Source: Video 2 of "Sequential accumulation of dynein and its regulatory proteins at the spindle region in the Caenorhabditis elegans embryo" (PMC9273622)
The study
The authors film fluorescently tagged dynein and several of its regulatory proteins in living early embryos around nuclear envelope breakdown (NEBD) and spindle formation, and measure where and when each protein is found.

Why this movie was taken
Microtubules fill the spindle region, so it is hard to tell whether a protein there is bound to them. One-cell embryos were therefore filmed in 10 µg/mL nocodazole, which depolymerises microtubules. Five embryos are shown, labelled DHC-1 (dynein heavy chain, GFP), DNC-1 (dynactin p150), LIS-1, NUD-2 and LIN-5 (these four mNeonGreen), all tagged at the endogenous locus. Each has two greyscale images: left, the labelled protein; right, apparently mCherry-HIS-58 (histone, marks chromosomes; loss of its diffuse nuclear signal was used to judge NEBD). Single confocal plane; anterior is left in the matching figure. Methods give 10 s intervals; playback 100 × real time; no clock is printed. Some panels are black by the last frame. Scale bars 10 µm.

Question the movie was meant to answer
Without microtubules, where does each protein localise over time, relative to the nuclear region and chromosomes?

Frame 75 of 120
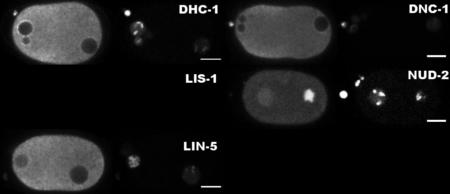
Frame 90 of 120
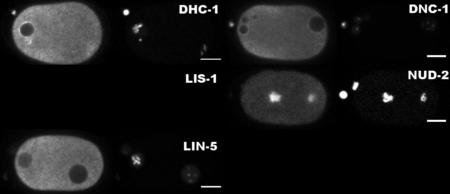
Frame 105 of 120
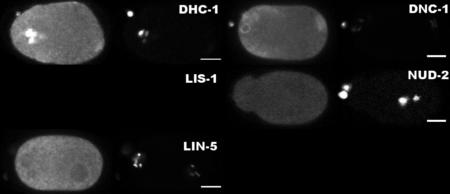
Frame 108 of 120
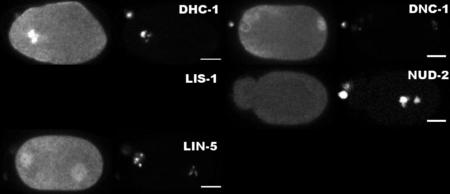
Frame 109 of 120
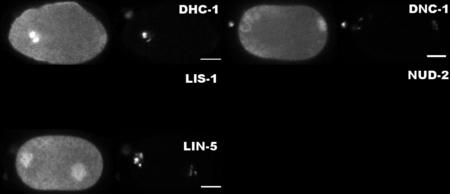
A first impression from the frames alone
NUD-2 leaves two chromosome masses in one cytoplasm at different times while both stay compact. Seen: the posterior patch is bright at frame 86, weaker at 89-90 and nearly gone at 92 while the anterior is still bright. The anterior patch fades over frames 92-103. HIS-58 remains compact at both sites to frame 108. The embryo outline is still smooth during the posterior loss and constricts anteriorly afterwards. The release order repeats the NEBD order. A single cell-wide exit signal would predict simultaneous loss. Inference: NUD-2 residence is set by a local timer starting at NEBD or kinetochore assembly, or a local posterior inhibitor or phosphatase acts first.

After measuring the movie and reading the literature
NUD-2 leaves sperm chromosomes before egg chromosomes
In one drug-treated worm embryo whose two parental chromosome sets cannot meet, the dynein helper NUD-2 leaves the sperm-derived set 43-60 seconds before the egg-derived set; the paper already plots what appears to be this embryo, and the only other embryo it plots does not clearly show that order.

When microtubules are removed from a worm zygote, sperm and egg pronuclei cannot meet, so one cytoplasm holds two separate sets of chromosomes. The sperm set, which has the centrosomes, enters mitosis first. Does NUD-2 also leave the two sets at different times, and is a local timer needed?

The tests that would settle cause (z-stacks, a cyclin or Cdk1 reporter, blocking the anaphase-promoting complex) cannot be run on this file. What follows rests on one embryo.

The staggered loss is seen. NUD-2 on the posterior mass falls to half its peak excess at frame 88.9 and on the anterior at 95.0, about 60 s apart. During frames 86-88 the two change in opposite directions, which excludes bleaching and whole-field drift. Local focus is a real confound: posterior histone slips slightly in those frames and drops to 16% by frame 93. But the mass comes back. At frame 95, with posterior histone at about 60%, NUD-2 per histone is about 9% of its earlier level there and 61% at the anterior mass. By the same ratio the gap is about 43 s. Both masses stay compact to frame 108.

The local-timer reading is not supported. Nuclear breakdown was about 100-115 s apart, but NUD-2 loss only 43-60 s apart, so time on the chromosomes is unequal (about 255 against 200-217 s). The paper's Fig. S6h has a second nocodazole embryo in which the egg pronucleus broke down about 1.8 min later, yet peaks and starts to fall before the sperm one. This does not settle it: the egg curve then levels off at about 2 and never reaches half-loss, and focus could explain the dip. Speaking for a local contribution, loss order equals breakdown order here, and the dynein embryo looks posterior-first, although its posterior chromosomes leave the plane at the same moment. The clear order is thus 1 of 2 plotted NUD-2 embryos, with no independent repeat.

My preferred account, about 45%, is a largely shared exit from mitosis with a local lag or gradient. Fast loss around anaphase is what the one untreated NUD-2 embryo shows. Exit waves of about 32 um/min in Xenopus extract would cross 19 um in about 35 s, near but below the gap seen. This is inference.

The source paper already plots this: S6g-h Embryo 1 appears to be the same embryo, with both declining curves. The authors use it for entry only and do not discuss exit in the passages I read. The observation is sound but already displayed; its proposed mechanism is untested and not favoured.

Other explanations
1. Fixed local timer from NEBD or kinetochore assembly (first reader). For: loss order equals NEBD order in this embryo; residence times agree within about 20%. Against: residence differs by about 40-55 s (1 embryo), and Embryo 2's later-NEBD pronucleus turns over first (not decisive, see above). Strict timer about 15%; a partial local timer about 20%.
2. Posterior inhibitor, phosphatase or centrosome-linked exit cue. For: posterior first here, perhaps in DHC-1. Against: Embryo 2's initial fall is oocyte-first; nothing measured. About 10%.
3. Focus alone. For: posterior HIS-58 falls 84% by frame 93, and the 86-88 fall is mostly matched by HIS-58. Against: frames 95-98, HIS-58 back at about 0.6 with NUD-2 absent. About 5%; focus does exaggerate the gap.
4. Unlisted causes, about 5%.

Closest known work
Nearest: PMC9273622 (source; passages and Figs 3, 4, S3, S4, S6 opened): the same staggered decline plotted in S6h, not interpreted. Left as new: only the focus-corrected gap and the compression relative to the NEBD gap, in one embryo.
PMC5818066 (opened, passages): NUD-2 recruited to kinetochores by HCP-1/2, monopolar assay; no two-mass exit timing in the passages read.
PMC7755385 (opened, passages): mitotic entry and exit spread as waves in Xenopus extract, commonly from sperm nuclei; exit about 32 um/min. Same idea of staggered exit, different system and readout.
PMC7290841 (opened, passages): nocodazole checkpoint delays in embryos; no asynchrony within a cell in the passages read.
PMC6602339 (abstract opening only): binucleate yeast zygotes used to study where checkpoint effectors act; closed mitosis.
Papers on centrosome/Aurora A timing of pronuclear NEBD and on fused vertebrate cells with two spindles are recalled only and were not found in the searches.

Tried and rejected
First measuring script indexed the wrong axis and failed; redone in a check. Bleaching, global gain and whole-field focus rejected by opposite trends at frames 86-88. My first wording that posterior histone was steady there was too strong: the ratio falls only 7%. Focus-only is rejected by frames 95-98 instead. DHC-1 rejected as a decisive repeat: posterior HIS-58 vanishes with the signal and the tracker then locks on to the scale bar from frame 106. LIN-5 is a weak control: different pool, posterior HIS-58 falls by 118-120. My first reading that Embryo 2 reverses the order is narrowed to its peak and initial fall, since the oocyte curve never reaches half-loss. Searches for asynchronous exit in one zygote found no direct match.

